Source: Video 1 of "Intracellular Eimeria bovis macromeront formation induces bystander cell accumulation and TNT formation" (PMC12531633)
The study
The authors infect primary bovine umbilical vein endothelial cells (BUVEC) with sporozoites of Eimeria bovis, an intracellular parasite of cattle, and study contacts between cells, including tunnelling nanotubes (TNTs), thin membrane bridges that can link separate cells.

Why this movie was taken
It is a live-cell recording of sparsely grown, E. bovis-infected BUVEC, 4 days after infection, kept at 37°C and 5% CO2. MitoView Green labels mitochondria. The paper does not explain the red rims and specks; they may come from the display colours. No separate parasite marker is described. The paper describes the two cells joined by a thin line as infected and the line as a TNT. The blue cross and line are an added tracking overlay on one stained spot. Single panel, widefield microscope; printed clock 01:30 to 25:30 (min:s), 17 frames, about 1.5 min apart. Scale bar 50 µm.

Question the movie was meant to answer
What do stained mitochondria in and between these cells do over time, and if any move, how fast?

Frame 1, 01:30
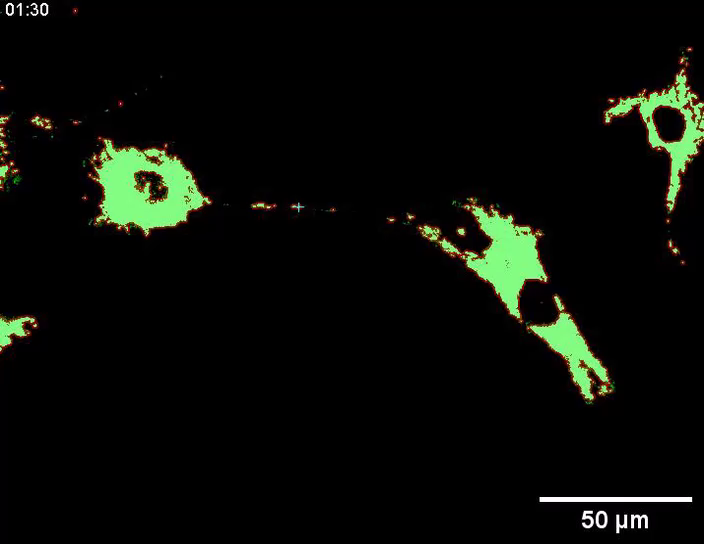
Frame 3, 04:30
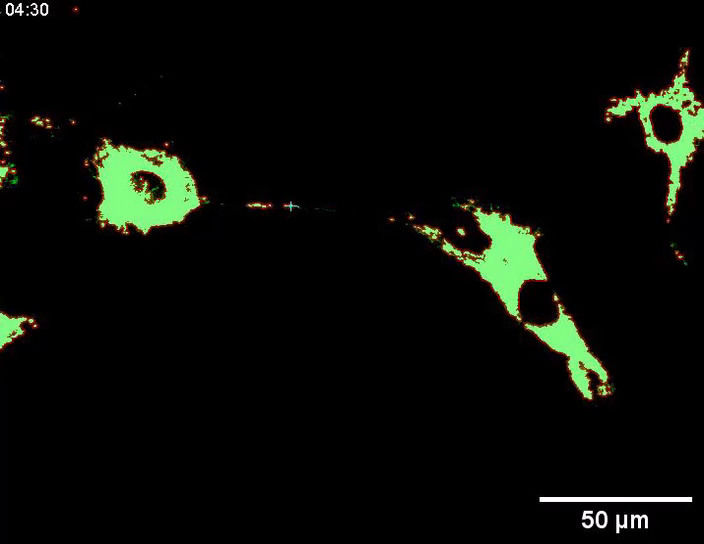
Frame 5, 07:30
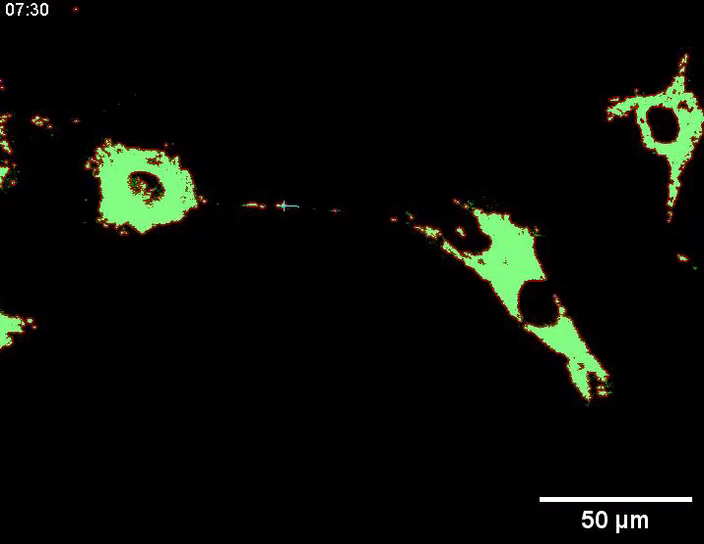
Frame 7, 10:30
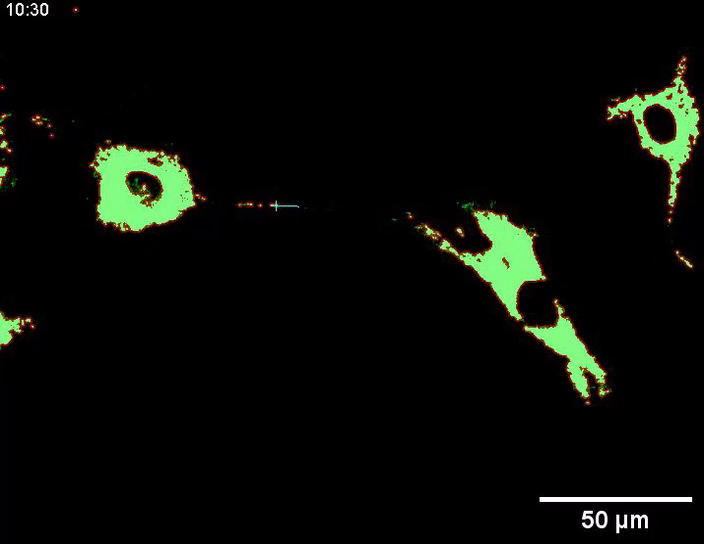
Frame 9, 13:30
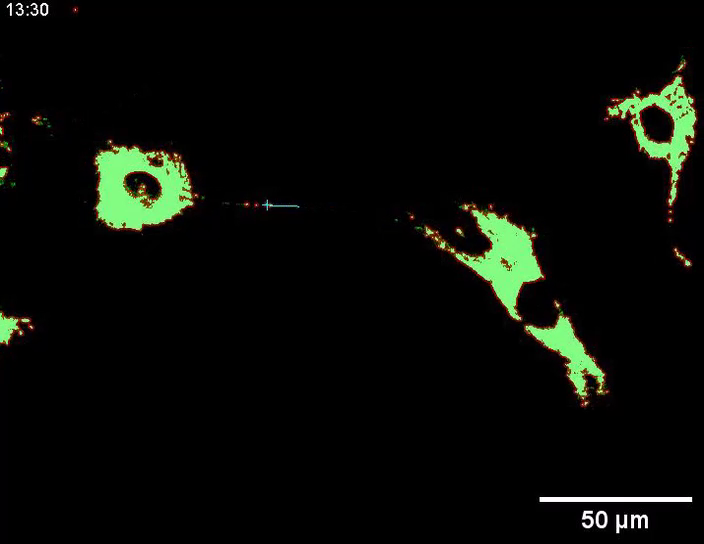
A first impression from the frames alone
The tracked body may be the trailing end of a retracting, already separated process rather than cargo crossing an intact bridge. Seen: in most frames the tracked body is the rearmost clear stained body on the moving side. The bodies ahead of it move the same way but less, and the spot at the rounded cell's tip stays nearly fixed after 06:00. The stained bodies on the spindle side do not follow. The stain-poor span between the tracked body and the first lasting stain of the spindle-shaped cell roughly doubles, from about 30 to nearly 60 µm. Inference: movement that is largest at the free end and falls to almost nothing at the root is expected of a process reeling in toward its cell after breaking or detaching. The steady 0.8 µm/min would suit active retraction better than elastic recoil, which should slow with time. The notes considered a shortening segment but not a break. This matters because the same speed would then not measure transport between cells.

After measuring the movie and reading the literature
Moving mitochondrion: transfer and broken thread both unproven
In one recorded pair of cells, a mitochondrion said to be crossing a thin bridge moves toward a cell that is itself shifting the same way, and fainter stain trails behind it in the first 7-8 of 17 frames, so neither a broken, reeling-in thread nor a completed transfer is shown.

The test that would decide this, a view of the membrane behind the moving body, cannot be run: the recording has one mitochondrial dye, a display cut to zero, and a published phase image only at 01:30. Everything below concerns one bridge in one movie.

The motion is real. The cross travels 20.4 µm in 24 min, 0.82 µm/min by fit, without slowing, and the empty-looking span behind it grows from 30.6 to 57.8 µm. Two of two bodies followed ahead of it later move the same way more slowly. Stained references, a spindle cell and a left-margin cell, move at most 4 px in x, against 62 for the cross, so drift does not explain it. The fixed speck may be a hot pixel and is not used.

The lead needs two corrections. Stain lies behind the tracked body in frames 1-7, faintly in 8, and in none of the nine later frames; one spot trails at the same speed in frames 5-7 and one hardly moves. So the body was not the end of the stained string early on. And the rounded cell itself shifts left, by 2.4-3.8 µm by registration, with its right side receding 5.6-6.2 µm at four of four thresholds. How far its tip retreats depends on threshold: 8.6-9.2 µm at three, but 2.6 µm at the lowest, where the root is nearly fixed after frame 5, as the first reader said.

These results cut both ways. A break is not shown: phase shows a continuous line at 01:30 while the movie is blank over about 17 µm of it, and some faint stain elsewhere fades too, though a bright isolated spot does not. A later break is not excluded. Transfer is not shown either: the body begins and ends in mid-bridge, and both cells carry the same dye. The paper gives 1.02 µm/min; its overlay over 24 min gives 0.85, of which cell shift or tip retreat could account for roughly 12-45%. Most of the motion therefore still needs process shortening or transport, which are not separated here.

My inference, about even odds, is that mitochondria already near the rounded cell are drawn inward by a mixture of these. Bulk retraction of docked mitochondria is known in neurons (PMC5544698), and a review warns that shape cannot separate TNTs from retraction fibres (PMC13105407). What is new is only the re-measurement of this recording. Phase frames up to 25:30, if kept, would settle the break.

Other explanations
R1. Separated, retracting process with the tracked body at its end (the lead), about 15%. Test needed: membrane continuity; cannot be run. For: steady speed; 2 of 2 later bodies ahead slower; no stain behind in 9 of 9 frames from frame 9; root nearly fixed at low threshold. Against: phase line at 01:30; stain behind in frames 1-7, including a trailing spot at equal speed and a near-stationary one; no speed change when that stain disappears. Fading is an alternative for the empty tail: the first spindle spot (654 to 0) and top-left bodies (662 to 331) also fade, but the bright isolated spot does not (611 to 674). A break after about 12:00, or an end behind the faint follower, is not excluded.
R2. Slow transport through an intact nanotube into the rounded cell (the paper), about 25%. Test needed: departure and arrival, or two dyes. Run by inspection: neither departure nor arrival occurs in 17 frames. For: phase line; motion exceeds the cell's shift; a stationary spot is left behind. Against: near bodies move with the edge in frames 1-7.
R3. Stage drift or tracking artefact, under 5%: stained references move at most 4 px in x and the body is visible beside the cross.
Remainder: mixtures not separable at 1.5 min sampling.

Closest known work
Nearest: PMC5544698 (opened at passages): in chick neurons, growth cones retract at about 27 µm/h (0.45 µm/min) after nocodazole and docked mitochondria retract in bulk, fastest distally and stationary further than 100 µm away. Same: an end-to-root speed gradient at a similar order of speed. Differs: neurons, drug-induced, growth cone seen.
PMC13105407 (opened at passages): review; morphology alone does not separate TNTs from filopodia or retraction fibres, transfer defines them, spontaneous fission is possible. Same caveat, no such movie.
PMC12531633 (source, opened): same motion, read as transfer.
PMC13529501 (opened at passages): same group's follow-up, 89% of meront-carrying cells obtain bystander mitochondria; no re-analysis of this movie in the passages seen.
PMC9806176, PMC10598779 (opened at passages): TNT mechanics, and 5-7 s mitochondrial imaging; no matching case in the passages seen.
Left as new: only the re-measurement of this one recording (stain behind the body, shift of the receiving cell, unreached endpoint). The idea is not new.

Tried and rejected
Fixed speck as drift control: withdrawn, possibly a hot pixel; replaced by stained references. Blank span as absent membrane: rejected, the display is blank on part of a bridge that phase shows continuous. Raising contrast behind the body: only mitochondrial spots and compression residue. Single-threshold tip retreat of 8.6 µm: kept only as the upper part of a 2.6-9.2 µm range. Body centroids near the cross: contaminated by overlay. Straight-line tether test: inconclusive (frame 17 cross fits, a frame 16 body is 2-3 px off). Upper-right process as comparison: irregular.

